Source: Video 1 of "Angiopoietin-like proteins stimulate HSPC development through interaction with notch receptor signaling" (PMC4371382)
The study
The authors use zebrafish embryos and cultured human cells to study angiopoietin-like proteins and notch signalling in the formation of blood stem and progenitor cells (HSPCs).

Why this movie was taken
To follow endothelial cells of the dorsal aorta in live embryos given constitutively active human NOTCH1 (NICD) under the endothelial kdrl promoter. A separate film shows control embryos given eGFP instead. The host is Tg(kdrl:Hras-mCherry);casper, a transparent fish with membrane mCherry (red) in all endothelial cells. Green is eGFP from a co-injected drl promoter construct (blood, vascular and cardiac lineages); it marks cells carrying the injected DNA, which is mosaic, and is not the NICD protein itself. Top panel: red and green merged; bottom panel: GFP alone in grey, with numbered white arrows added by the authors. DA: dorsal aorta; PCV: posterior cardinal vein. Spinning disk confocal maximum projections, cropped, 10 min per frame; imaging sessions began at about 28 h post-fertilization. No clock is printed. Scale bar 25 µm.

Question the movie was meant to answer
What do transgene-carrying cells in the ventral wall of the dorsal aorta do over time?

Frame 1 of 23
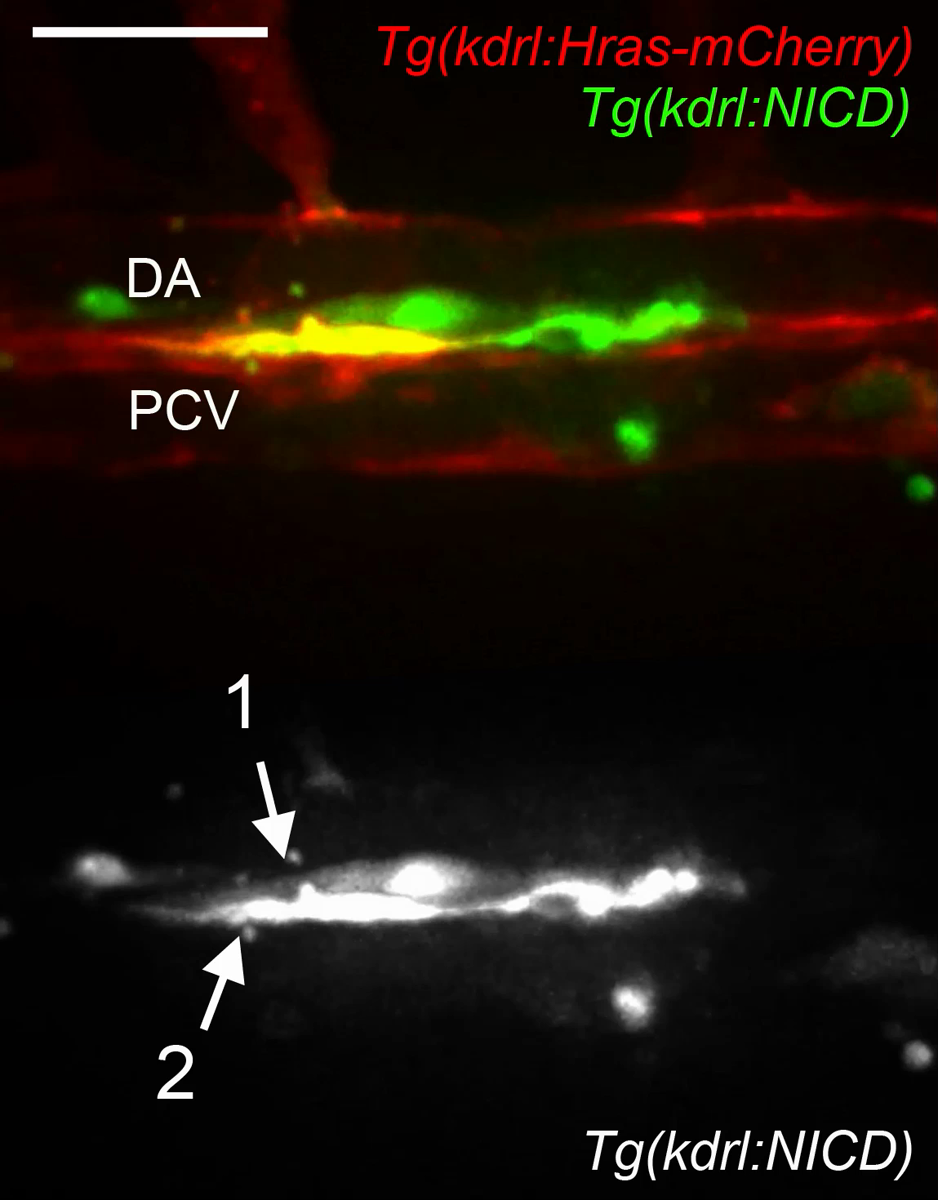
The dorsal aorta is a tube of flat endothelial cells lying just above the posterior cardinal vein, and its floor normally contains hemogenic endothelium. From other zebrafish work, Notch signalling helps give these cells arterial and then blood-forming identity. Mostly from about 35-40 h onward [PMC11136496, PMC8085226], some contract along the aorta, round up and leave the wall toward the vein as HSPCs, the endothelial-to-hematopoietic transition. Here NICD, the already-cleaved, active form of the receptor, should drive Notch target genes without ligand in the cells that carry it, testing how sustained signalling affects this behaviour.

At this start, cell 2 is still an endothelial cell in shape: a thin spindle, roughly 35 µm long, stretched along the aortic floor, where its GFP overlaps endothelial mCherry. Cell 1 lies against it on the luminal side, also elongated, with a brighter, thicker region that is probably the nucleus and its surrounding cytoplasm. In a projection it could instead sit on the side wall. Neither has rounded up or left. A neighbouring GFP-positive cell or cells along the floor look knobbly and irregular, perhaps already changing shape or under stress. Isolated round GFP-positive bodies may be blood cells or fragments; their origin cannot be told from one frame. GFP marks DNA uptake, so NICD activity is inferred.

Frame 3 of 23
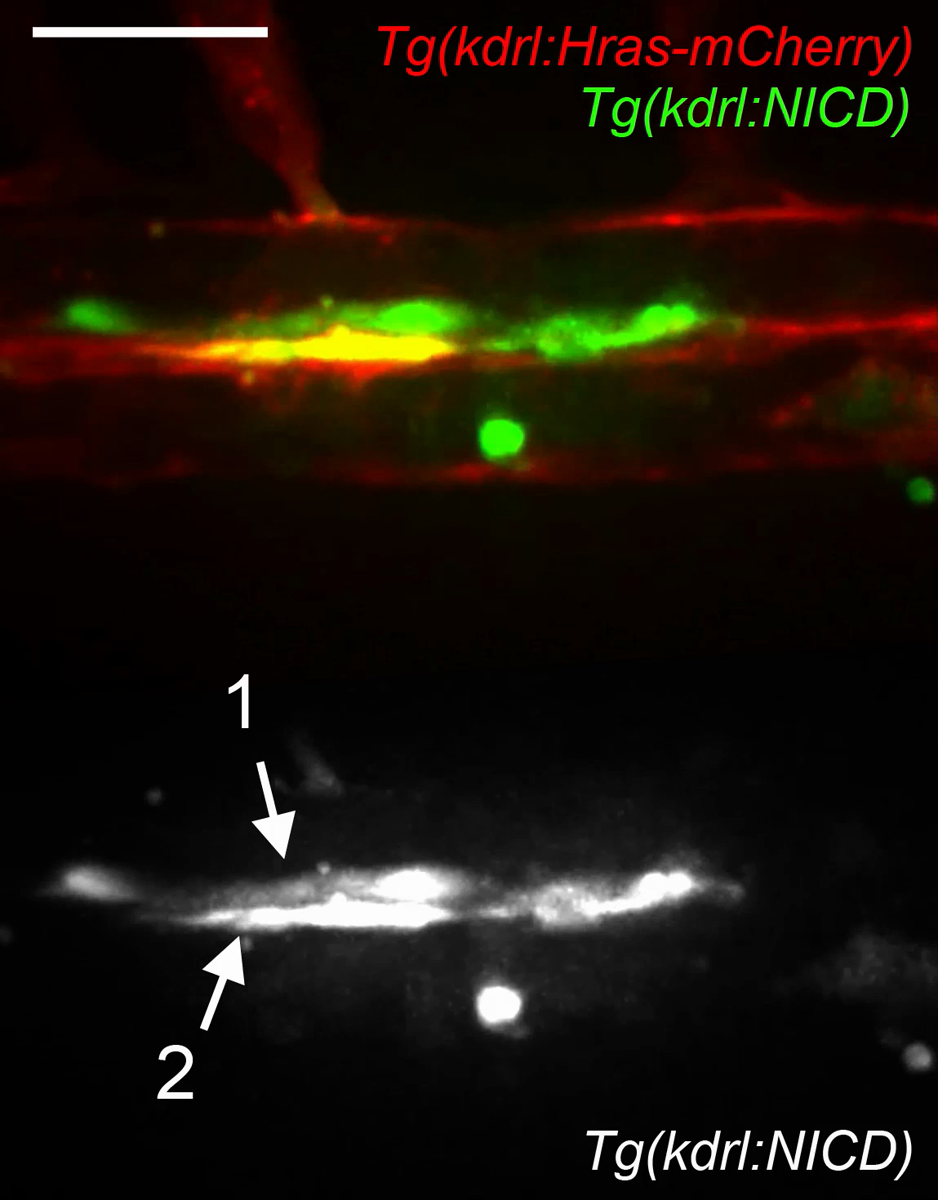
The two numbered cells are still held in the aortic floor as flat endothelial cells about 20 min on: cell 2 remains a thin spindle, and cell 1 keeps its thicker, probably nuclear, region without bending or rounding. If NICD is active in them, it has not yet pushed either into visible emergence.

The unnumbered neighbour is the one remodelling. Its smooth, arched strand loses the bright link toward cell 2, then its near part becomes a broader, grainier mass that fills the gap beneath the arch, while its far end stays knobbly. This could be a cell pulling in its process and reshaping, or early breakdown; it has not left the wall.

Over the vein, a compact GFP-positive cell, if it is the same one throughout, shifts about 14 µm and becomes rounder. That is far too slow for free flow, so it is probably crawling or loosely attached, perhaps a blood cell or macrophage.

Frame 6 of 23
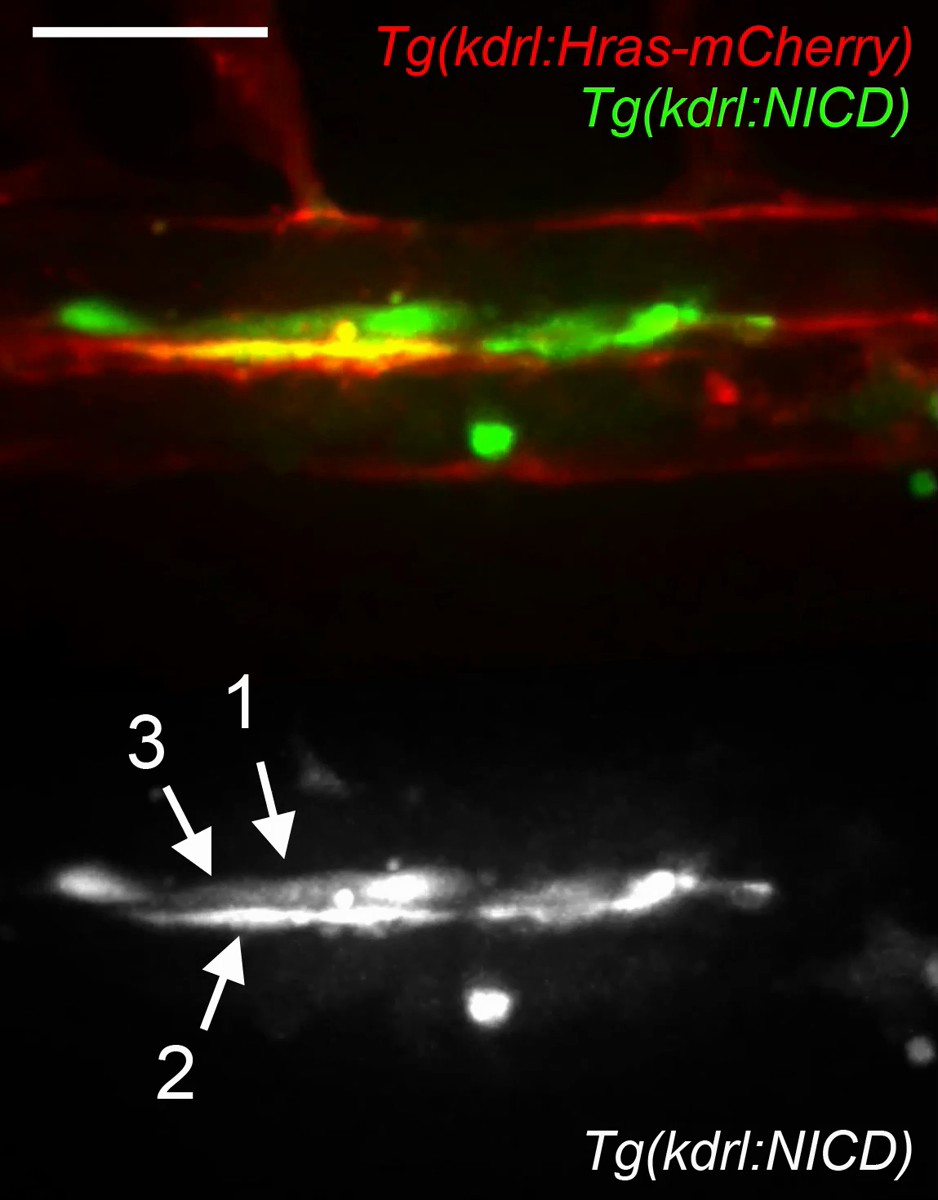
The transgene-carrying cells stay in the aortic floor over these 30 min, but their surfaces are active. A small bump already present on cell 2's luminal edge swells within 10 min to a round bulge about 3 µm wide next to cell 1's thick region; the bulge carries both GFP and mCherry and has become smaller by now, while cell 2's body looks thinner and more beaded. This fits cortical blebbing from actomyosin contraction, or a small shed fragment, which could be an early sign of stress. It is far too small to be a whole cell rounding up for emergence.

The authors now mark cell 3 on the dim, grainy stretch I had included in cell 1, so that stretch probably holds two overlapping cells. No division is visible.

The unnumbered neighbour flattens along the floor, with a thin process ending in a small round tip at its far end. It is remodelling without collapsing, though the tip could be shed membrane. The compact cell over the vein hardly moves, so it is probably attached. Small mCherry-positive, GFP-negative round bodies also appear near the vein, so rounded endothelial material is not limited to cells marked by GFP.

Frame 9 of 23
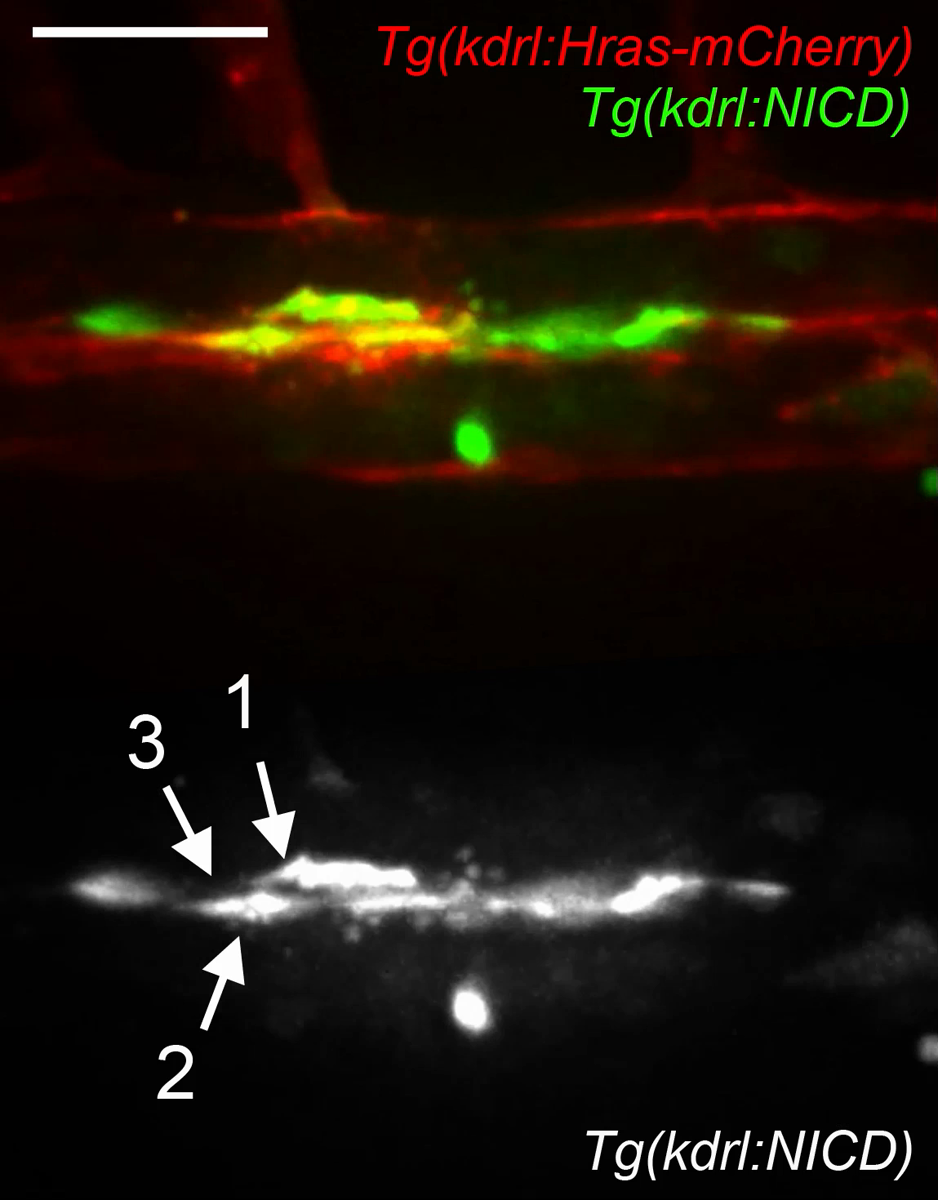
Cell 1 contracts abruptly along the axis of the aorta. It changes little for the first 10 min, then gathers its spread-out body over the next 20 min into a dense, jagged slab about 15 µm long on the luminal side of the floor. Its GFP and membrane mCherry both look more intense, probably because the same contents are packed into a thicker shape.

Round GFP-positive bodies of roughly 1-2 µm appear beyond its far end and beneath the floor, which fits blebbing and shedding of fragments. Cell 2's bulge is gone, and its spindle is shorter and broken into uneven bright stretches. GFP in cell 3's stretch dims by about a third, probably in part because overlapping cytoplasm has withdrawn, but a thin mCherry-rich stretch remains along the floor.

Contraction along the aorta also belongs to normal HSPC emergence, where the cell buckles outward toward the vein [PMC8085226]. Cell 1 gathers on the luminal side instead and sheds fragments, so NICD-driven emergence by an unusual route and early death or extrusion are both possible; neither a blood marker nor a death marker is present. The unnumbered neighbour keeps its elongated form, so the contraction is not shared by all GFP-positive cells.

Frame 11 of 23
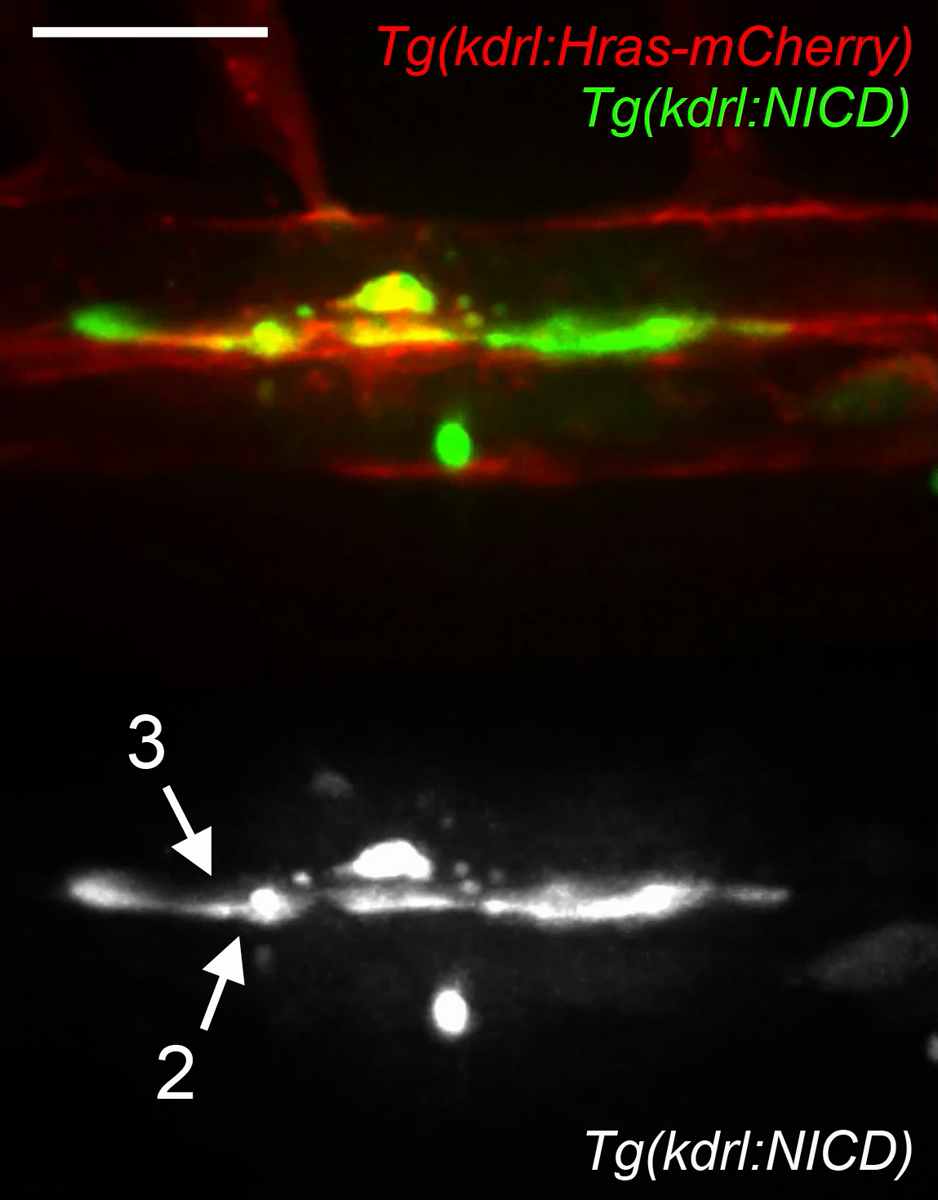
Cell 1 keeps contracting and loses most of its contact with the aortic floor. Its roughly 15 µm slab shortens first to a thick rod with a pinched-off knob at one end, then to a smooth domed mass about 8 µm long and 4 µm high, with a thin tail and a dark gap beneath. It still carries GFP and mCherry, so most of the cell seems to be gathered into one body. Rounding and lifting suit budding from the wall, but the dome bulges to the lumen rather than the vein, which differs from the usual zebrafish exit; small fragments nearby leave extrusion of a damaged cell possible. The authors drop its arrow as it lifts, perhaps because they count it as having left.

Cell 2 now contracts too: a nearly 4 µm ball condenses beside its arrow, separated from the strand under cell 1. Cell 3's share of that ball cannot be resolved.

Some fragments persist near cell 1, so they are probably tethered or outside the flow; those beneath the floor largely disappear, perhaps engulfed or out of focus.

The unnumbered neighbour becomes a smoother, more continuous strand, arguing against generalized imaging damage.

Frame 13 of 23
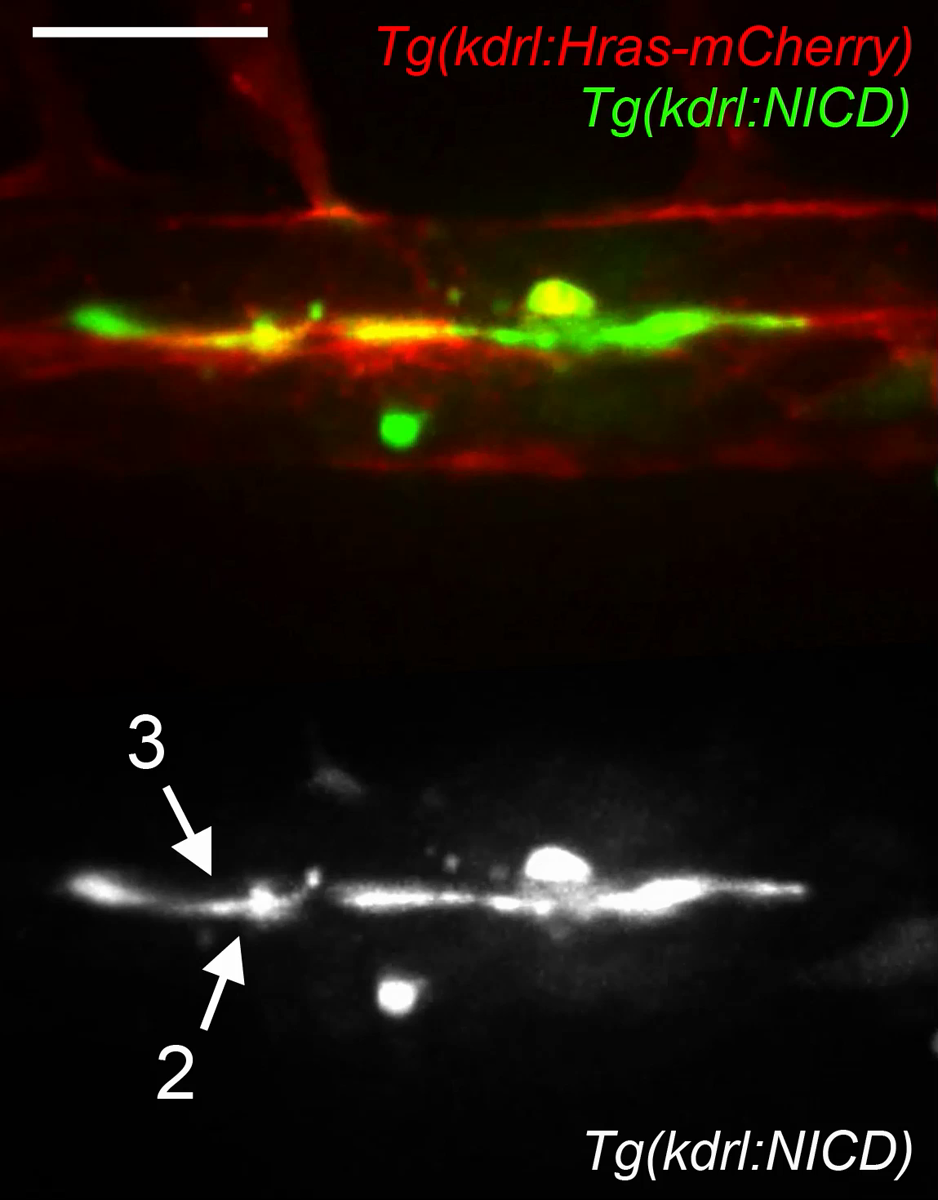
Cell 1's body has come away from its original place in the aortic floor and moves along the luminal surface. It shifts about 5 µm in the first 10 min and 12-13 µm in the next, losing its tail to become a smooth dome roughly 7 µm wide over the unnumbered neighbour. Free blood flow would remove it within seconds, so it is probably rolling or dragged on weak adhesions, or crawling. A path along the lumen rather than toward the vein is unlike the usual route of a zebrafish HSPC, but the smooth, compact outline shows no further breakup, so a living budded cell and an extruded dying one both remain possible.

The GFP- and mCherry-positive strand beneath it stays behind, so it is another cell's process or a residue. Cell 2's ball becomes smaller and ragged, with a small bleb or fragment beside it; cell 3 remains unresolved. The neighbour turns grainy and dim beneath the dome but stays elongated.

The compact cell over the vein moves about 6 µm the opposite way, which rules out simple specimen drift.

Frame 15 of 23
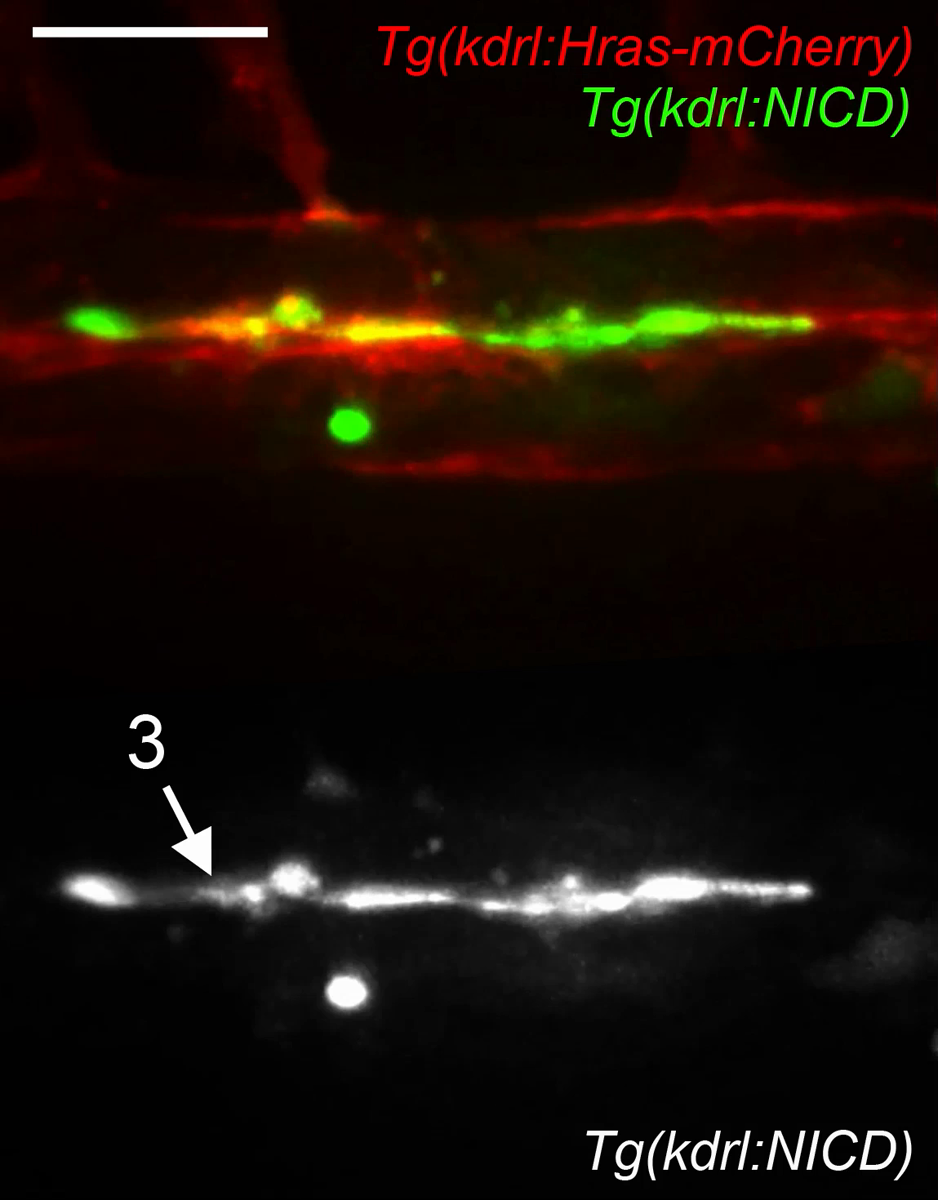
Cell 1's body is lost from view, most likely released into the circulation. Its smooth dome disappears within the first 10 min without an intermediate position or a visible move toward the vein. Detachment into the aortic flow explains such an abrupt loss best, although rapid engulfment or lysis is possible. The neighbour beneath stays in the floor, grainy but elongated, with a small luminal bump that could be its own bleb or residue from cell 1.

Cell 2 seems to follow the same course. Its ragged mass first broadens, then a lumpy, roughly 5 µm body carrying GFP and a smaller spot of mCherry protrudes from the luminal side, about 4 µm along the floor. The authors drop arrow 2 as this body appears, though part of it could be cell 3, whose marked stretch is now dim and granular in GFP but still rich in mCherry. Cell 2, like cell 1, contracts toward the lumen rather than the vein; whether the protruding body is alive cannot be told.

The strand beyond cell 3 fades, leaving a compact oval end that may be a separate cell.

